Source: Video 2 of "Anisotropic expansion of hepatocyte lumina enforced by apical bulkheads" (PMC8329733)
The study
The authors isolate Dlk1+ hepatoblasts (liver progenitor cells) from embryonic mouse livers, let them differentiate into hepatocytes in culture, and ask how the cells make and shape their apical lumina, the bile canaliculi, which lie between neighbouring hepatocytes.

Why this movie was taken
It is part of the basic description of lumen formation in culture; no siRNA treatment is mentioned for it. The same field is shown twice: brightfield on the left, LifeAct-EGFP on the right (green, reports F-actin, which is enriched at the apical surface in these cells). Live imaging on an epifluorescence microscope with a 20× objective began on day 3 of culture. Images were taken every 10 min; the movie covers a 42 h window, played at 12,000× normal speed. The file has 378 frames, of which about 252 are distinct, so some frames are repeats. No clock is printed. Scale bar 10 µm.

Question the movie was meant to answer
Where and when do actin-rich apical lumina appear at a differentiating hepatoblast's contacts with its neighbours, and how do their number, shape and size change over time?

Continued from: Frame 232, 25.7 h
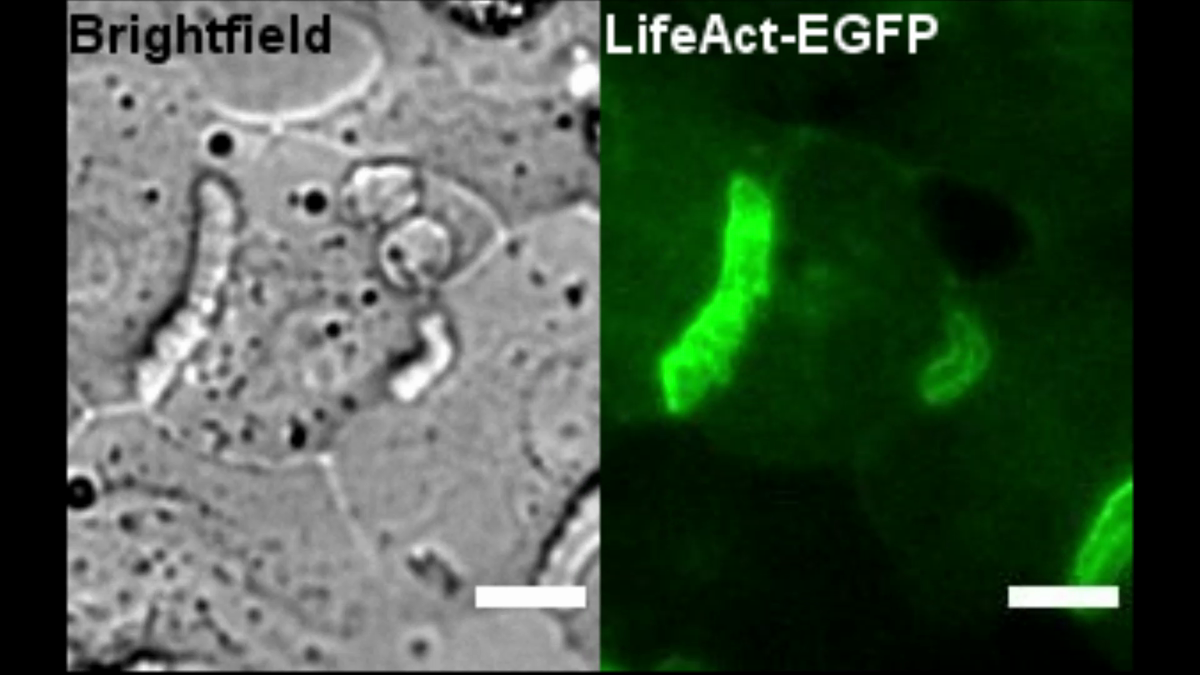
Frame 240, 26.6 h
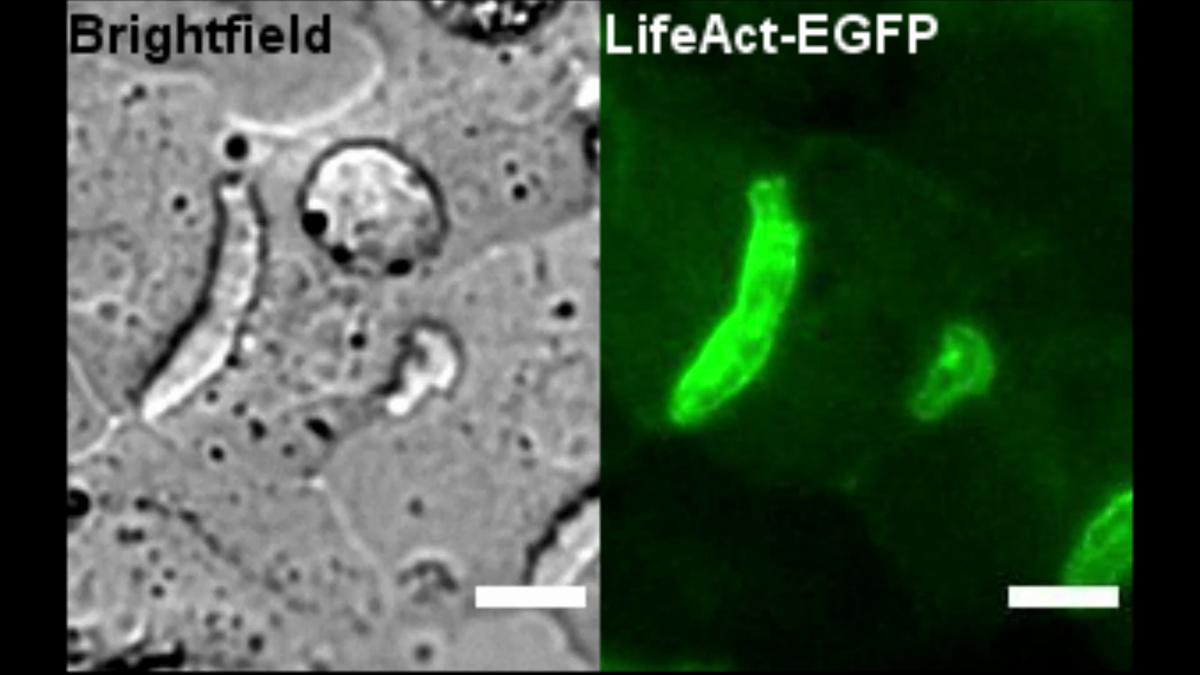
The reporter-dark cell leaves the plane of the sheet and rounds up above it. Its two spheres give way to one rough rounded body by 26.1 h, then a sphere about 12 µm across by 26.3 h. Meanwhile the dark gap in LifeAct shrinks from about 9 to 3 µm and closes, so neighbours spread beneath the cell as it leaves their plane. Only faint actin marks the re-forming border, without an obvious purse-string, so crawling neighbours may do much of the closing. The earlier spheres were probably parts of this cell already bulging above the sheet. Whether it is being pushed out, is climbing out, or is rounding up to divide or die is unclear.

The long lumen survives this nearby rearrangement. Actin-rimmed bulges appear near its lower end at 26.3 h and its upper part at 26.5 h, each smoothing by the next frame, which supports brief membrane yielding followed by cortical recovery. It becomes smoother, with a narrow neck at its upper end.

The central lumen briefly straightens, then swells at its upper end around a bright actin fold. Pressure from the departing cell therefore cannot alone explain its bend.

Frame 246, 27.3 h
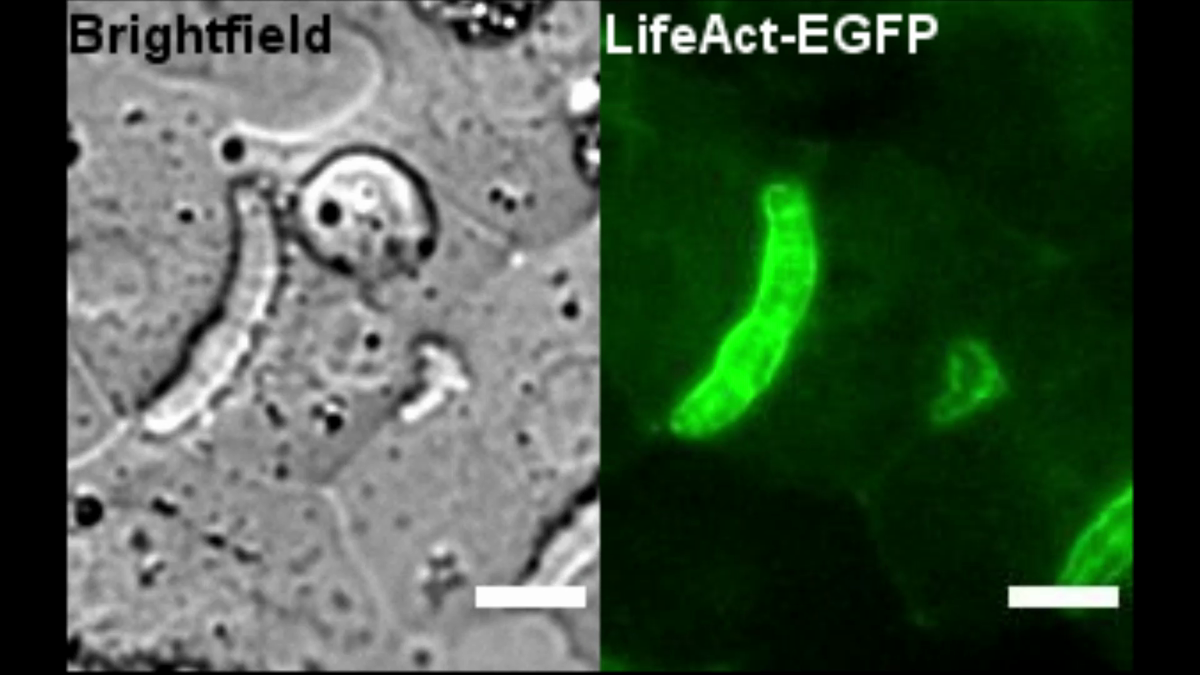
The long lumen shows the full life of one apical bulge, and the cortex again contains it. At 26.7 h an actin-lined knob about 2 µm across pushes from its upper half into the middle hepatoblast, with a smaller corner lower down. The knob is broader and lower by 27.0 h and gone by 27.1 h, leaving a smooth wall. Recovery within about half an hour fits local cortical yielding followed by actin-based retraction. The narrow upper end then widens toward the width of the shaft, while overall length barely changes, so no neck persists to divide the lumen.

The central lumen instead loses tautness. Its bright inner fold spreads at 26.7 h, then the outline becomes angular and dimmer and the refractile space thins, probably through partial fluid loss, although focus could contribute.

The sheet stays sealed beneath the rounded reporter-dark cell, which sits above it as a loose sphere and drifts slightly toward the long lumen. A straight border now ends at a sharp three-cell vertex beside it, so the middle hepatoblast has consolidated its new contacts.

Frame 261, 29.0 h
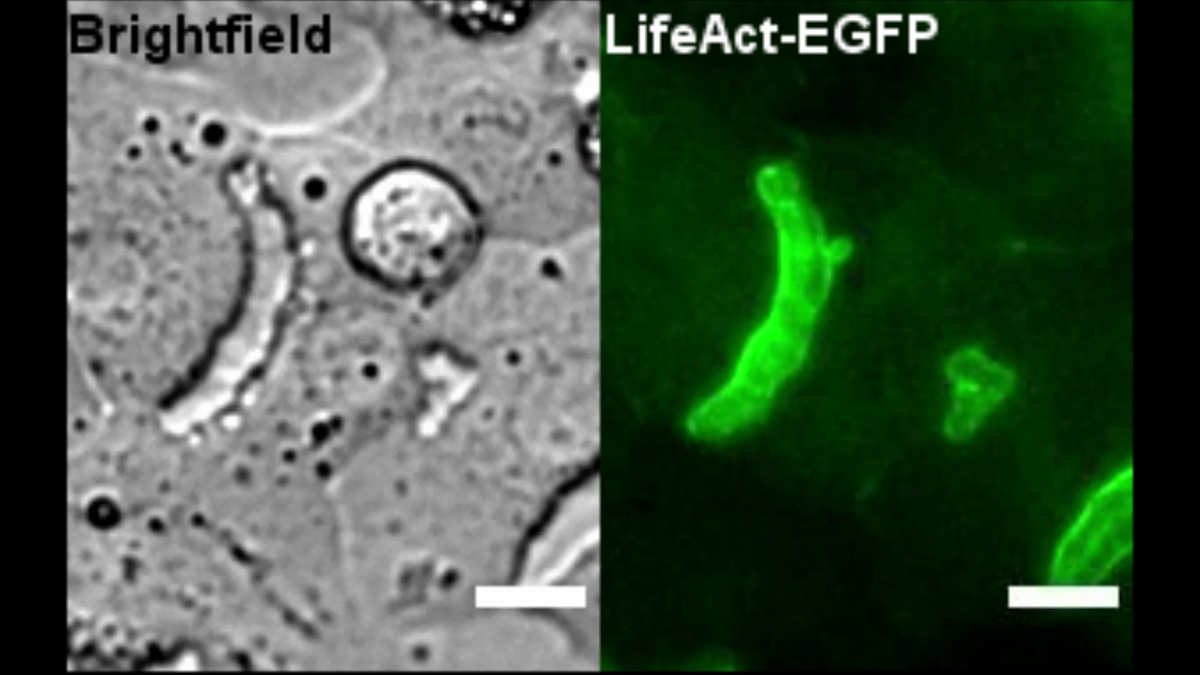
The long lumen keeps being deformed along its wall without losing its continuity, and the bulges turn over very fast. Two actin-lined knobs on short necks face the middle hepatoblast at 27.4 h, one on each half of the tube, and are gone by 27.6 h. Bulges at similar places return at 27.7-27.9 h and are gone by 28.0 h, another rises mid-shaft at 28.3 h and is gone in the next image, and the tube meanwhile looks segmented by a waist. The wall is smoother by 28.7 h, with a corner on its upper half; by 29.0 h a knob about 2 µm across projects from that region on a narrow neck. These shapes fit membrane herniating through small cortical gaps better than a broad stretch of the wall. In other cultured hepatocytes, raising canalicular pressure makes the apical membrane bleb into the cytoplasm in this way (PMC9930133). Whether the latest knob will retract or pinch off cannot yet be told.

The central lumen turns from a hook into an angular, three-lobed pocket about 8 µm long. Its refractile space persists and is broader again from 28.1 h, so any fluid loss I suggested was limited; uneven cortical tension or inner folds could explain the lobes.

The rounded cell above the sheet moves away from the long lumen, confirming it is only loosely attached.

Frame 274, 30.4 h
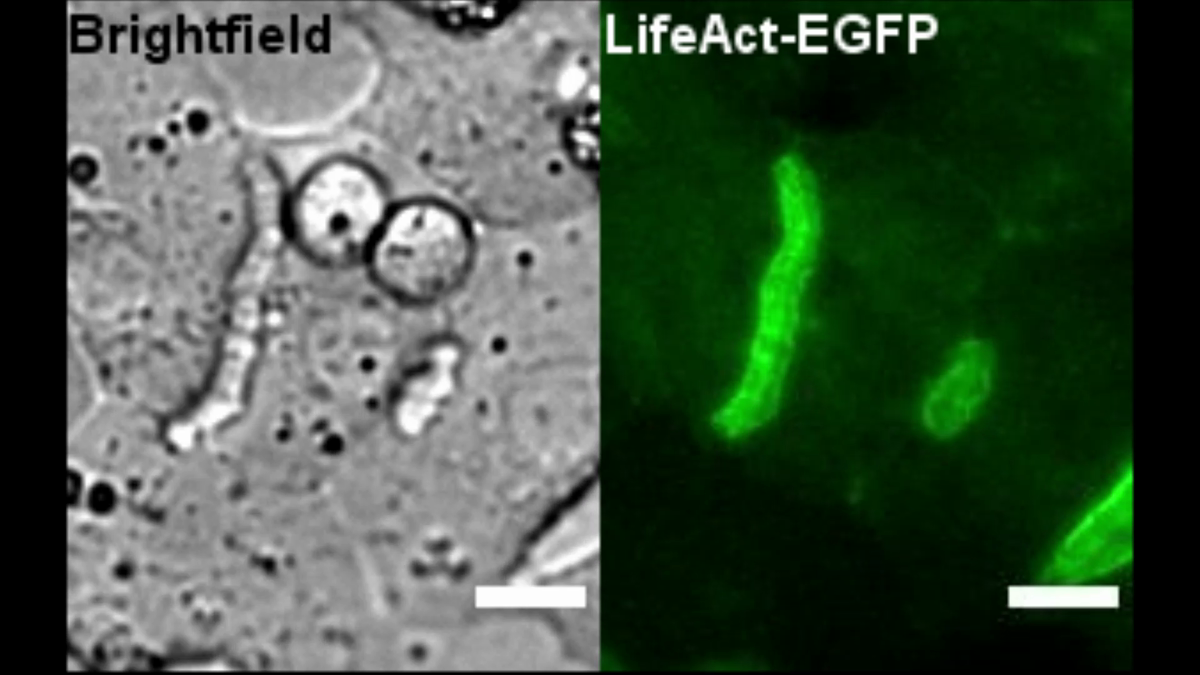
The round cell above the sheet divides. It elongates at 29.4 h, rounds again, then between 30.0 and 30.2 h becomes two touching, near-equal spheres about 9 µm across, close to what halving the volume of a 12 µm sphere would give. That fits cytokinesis better than apoptotic fragmentation. At least its later rounding was therefore probably mitotic, although about four hours as a sphere is long for mitosis alone, so it may first have climbed or been pushed out of the sheet.

The long lumen's stalked knob is gone by 29.2 h with no detached actin body visible, which favours retraction over pinching off. The lumen then narrows from about 5 to 3.5 µm and straightens while staying about 28 µm long on its curve, and its projected area falls by about a quarter, so it probably loses volume or flattens less. Narrowing extends beyond the region touching the round cell, so local squeezing is insufficient. Bars become prominent across its refractile space, about 2.5 µm apart, and they coincide with local actin maxima. That fits apical bulkheads, the actin-containing, junction-sealed links described in other hepatocyte cultures (PMC9930133), though folds from shrinkage could look similar.

The central lumen smooths from three lobes into an oval about 9 µm long, suggesting more even cortical tension.

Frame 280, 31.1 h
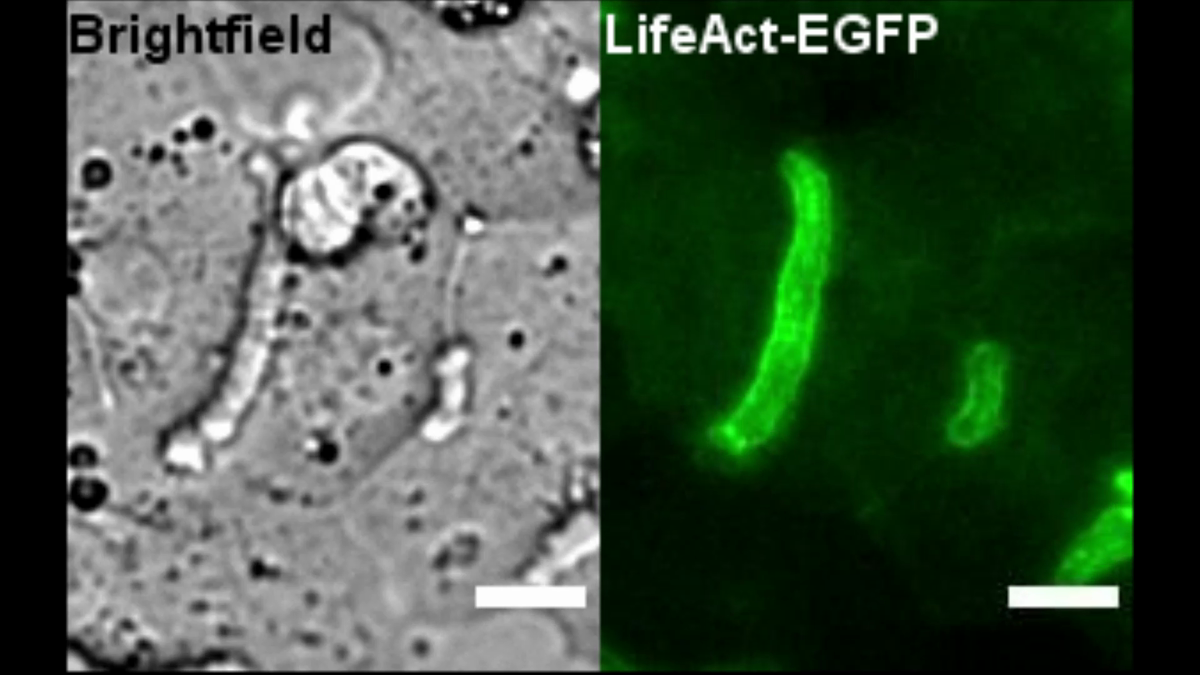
Both lumina become more tubular while staying on their original contacts, so shape is still being adjusted after length is established. The central lumen narrows from an oval about 5 µm wide to a kinked tube about 3.5 µm wide, staying about 9 µm long. As the daughter cells shift away, a straight border comes into view above it, running to the next vertex, so contact tension may be drawing it into line; fluid loss could also narrow it.

The long lumen smooths its bends and reaches about 30 µm along its curve. A small actin-lined bulge faces the middle hepatoblast at 30.7 h and is gone by 31.0 h, another brief yielding and recovery. A notch in the refractile space marks off its lower tip, but actin remains continuous there, so pinching off is not shown.

The daughters stay as touching spheres through 31.0 h, then press together into one irregular outline by 31.1 h. They are probably re-adhering after cytokinesis, although overlap or deterioration could look similar.

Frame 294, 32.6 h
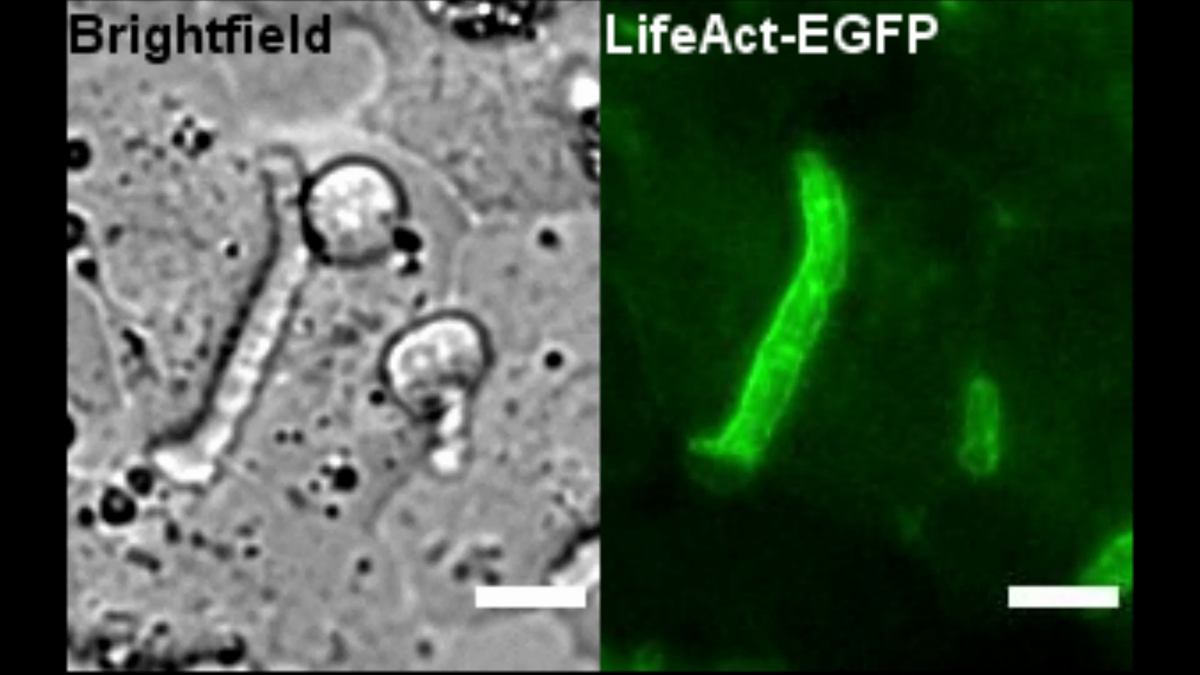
The long lumen reabsorbs its nearly separated tip, so the cavity stays one tube. Through 31.6 h the lower tip rounds into a bead about 4 µm across beyond a tight neck. From 32.1 h the neck opens, and by 32.6 h the bead has spread into a flat foot, with a bright actin spur toward the left-hand cell and a faint rim beneath. Pinching off thus did not follow. Contractile cortex at the neck probably relaxed, and nearby three-cell contacts may be pulling the tip sideways. The shaft straightens but bends at its upper third, and regular crossbars persist, still consistent with apical links.

The central lumen loses its kink, flares briefly around 32.1 h, then becomes a straight tube about 9 µm long and 3 µm wide, probably through tension or fluid loss.

The daughters separate after 31.6 h, so their re-adhesion at 31.1 h was at most brief. One comes to overlie the central lumen's upper end, so its brightfield outline there is unreliable, but the actin wall remains intact.

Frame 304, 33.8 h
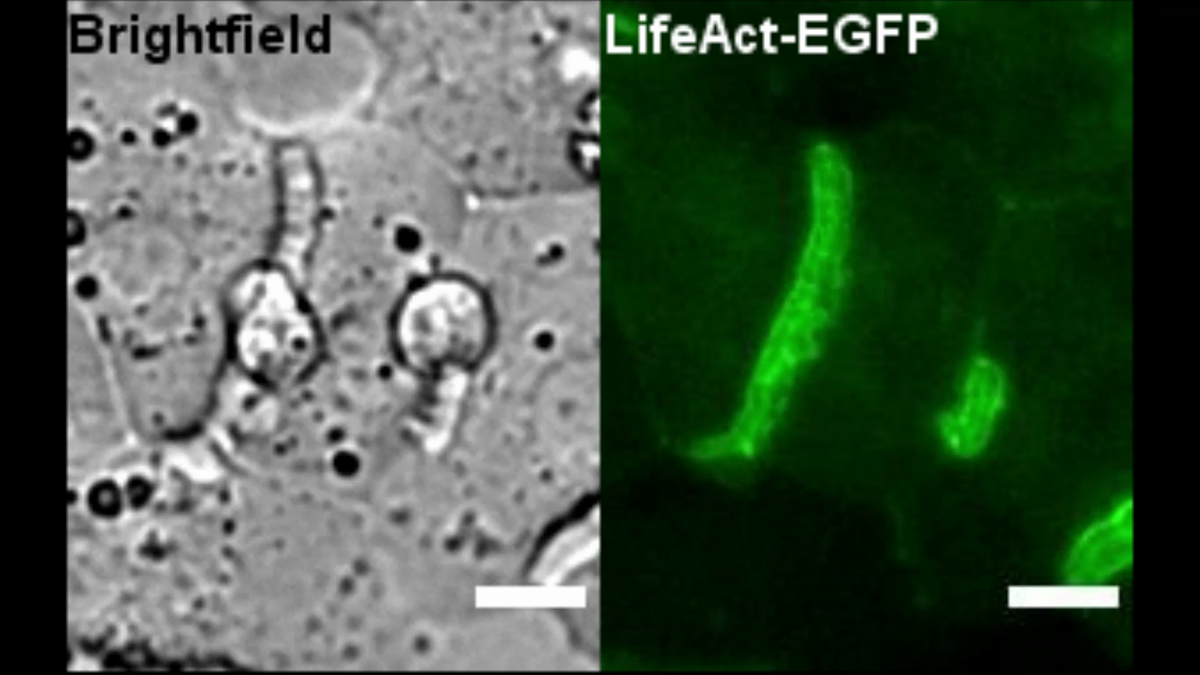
The middle hepatoblast's apical surfaces bulge inward at both of its lumina, suggesting that the wall's instability belongs partly to this cell. Along the long lumen, actin-rimmed bulges appear high on its side at 32.9 h, lower at 33.0 h, and as a cluster of round knobs mid-shaft at 33.2 h. Most are gone by 33.4 h, with smaller irregularities by 33.8 h, while the opposite wall stays comparatively smooth. The central lumen starts bulging toward the same cell at 33.4 h, then brightens and widens from about 3 to 4-5 µm. A weak or pulsing cortex in this hepatoblast probably yields to luminal pressure; recovery again fits actin repair.

The long lumen's foot rounds at 33.0-33.2 h, then flattens and extends sideways. Its faint lower rim may belong to a low-reporter third cell.

The daughter cells meet, separate by 33.4 h and change shape as they move, so they look viable and motile. One now covers mid-shaft in brightfield, but the actin wall beneath remains continuous.

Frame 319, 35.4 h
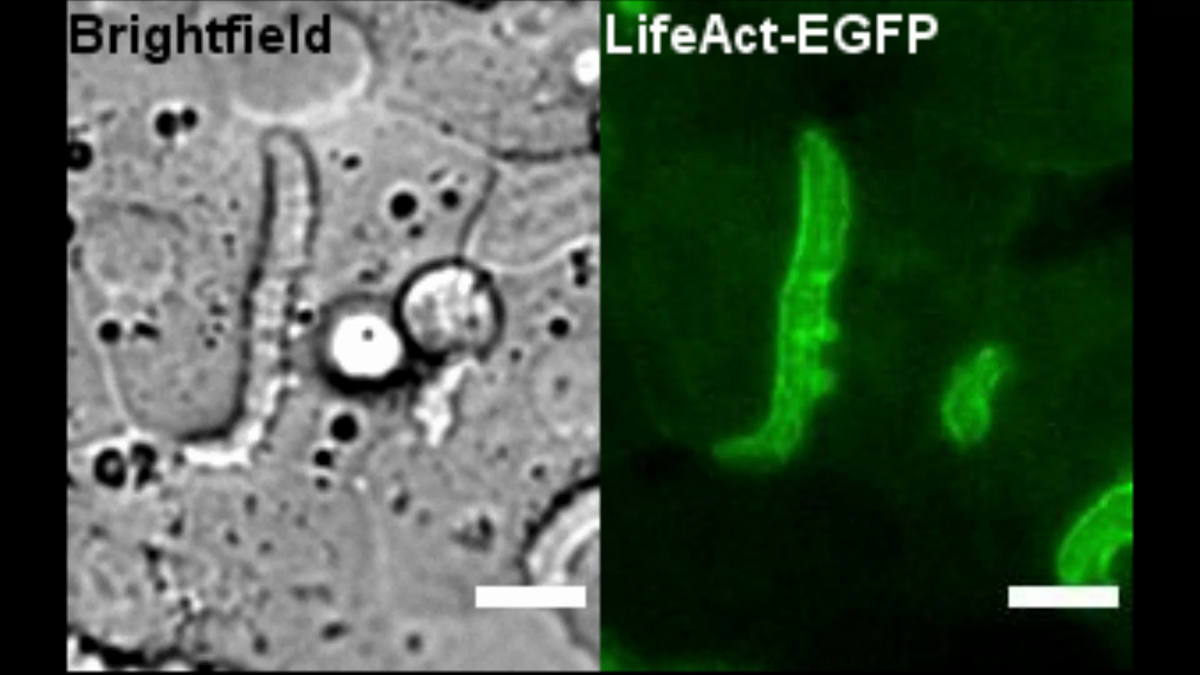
The middle hepatoblast's apical wall keeps yielding and recovering along the long lumen, but its other apical surface does not keep the same time. The long lumen's wall on this side is smooth at 34.1-34.5 h, ragged with knobs at 34.6-34.9 h, smooth again by 35.2 h, and carries two knobs on its lower half at 35.4 h, while the opposite wall stays even. The central lumen is instead most bent and angular at 35.3 h, when the long wall is smooth. The bulges therefore look local to each stretch of cortex, not driven by one pulse through the whole cell, although 10-min sampling could miss fast coupling.

The long lumen now turns a corner. Its foot extends as a refractile channel about 6 µm long beneath the left-hand cell, and a faint actin loop under it at 34.5-34.9 h supports a low-reporter third partner. The cavity thus probably crosses a three-cell junction, a step toward a canalicular network. The shaft's lower end meanwhile shifts about 3 µm toward the middle hepatoblast.

From 34.4 h a reporter-dark process wedges in from the right, bending neighbouring borders above the central lumen without opening it.

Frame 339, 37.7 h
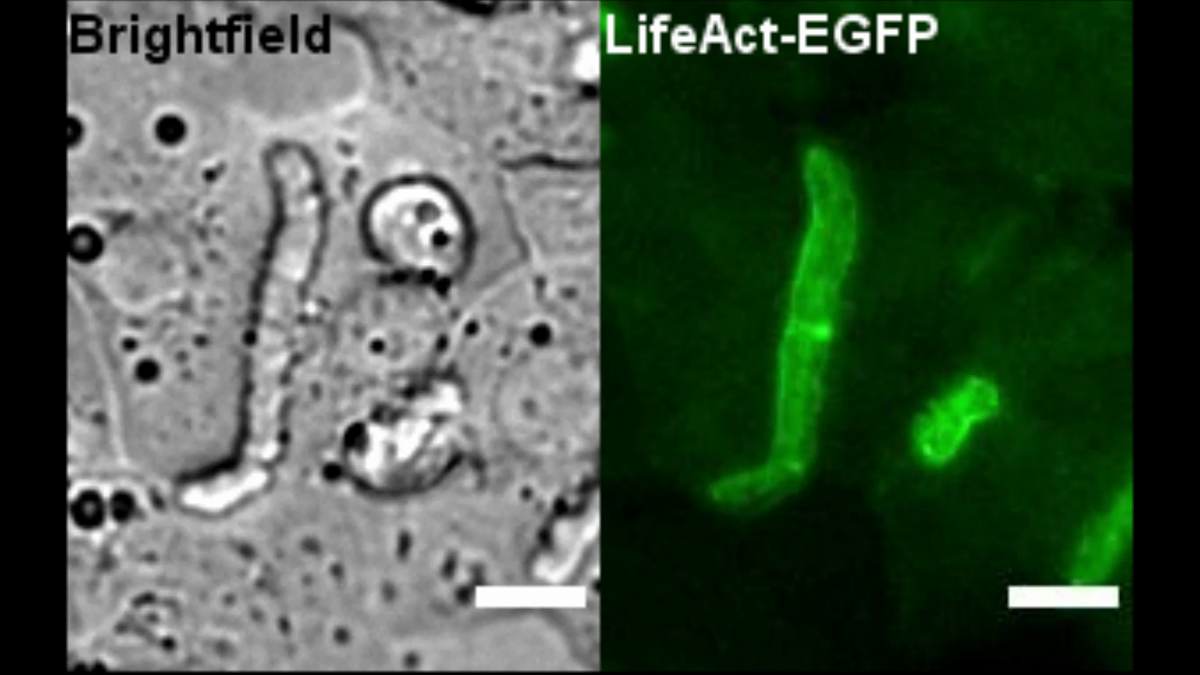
The long lumen is now lengthening mainly along its side channel, while its shaft stays about 30 µm long. The foot grows from roughly 6 to 9 µm and tilts downward, with actin visible along both edges by 37.7 h, which strengthens the case for a third apical partner.

The middle hepatoblast keeps bulging and recovering: knobs face it at 36.0-36.2 h, again, with bright actin foci, at 36.8-36.9 h, and one appears low on the shaft at 37.4 h. Each set is gone within about 20 min, probably through cortical yielding and actin repair. From 37.4 h one bright actin bar also crosses mid-shaft, away from that last knob, and it stays after the knob has gone and the shaft is smooth at 37.7 h. It may be an apical link spanning the tube, or actin left where an earlier bulge retracted.

The central lumen shrinks and dims by 36.5 h, then brightens, becomes lobed and tilts toward the border leading to its upper right. It is still irregular at 37.7 h, when the long wall is smooth, so the two apical surfaces again change independently.

The reporter-dark process withdraws without opening either lumen.

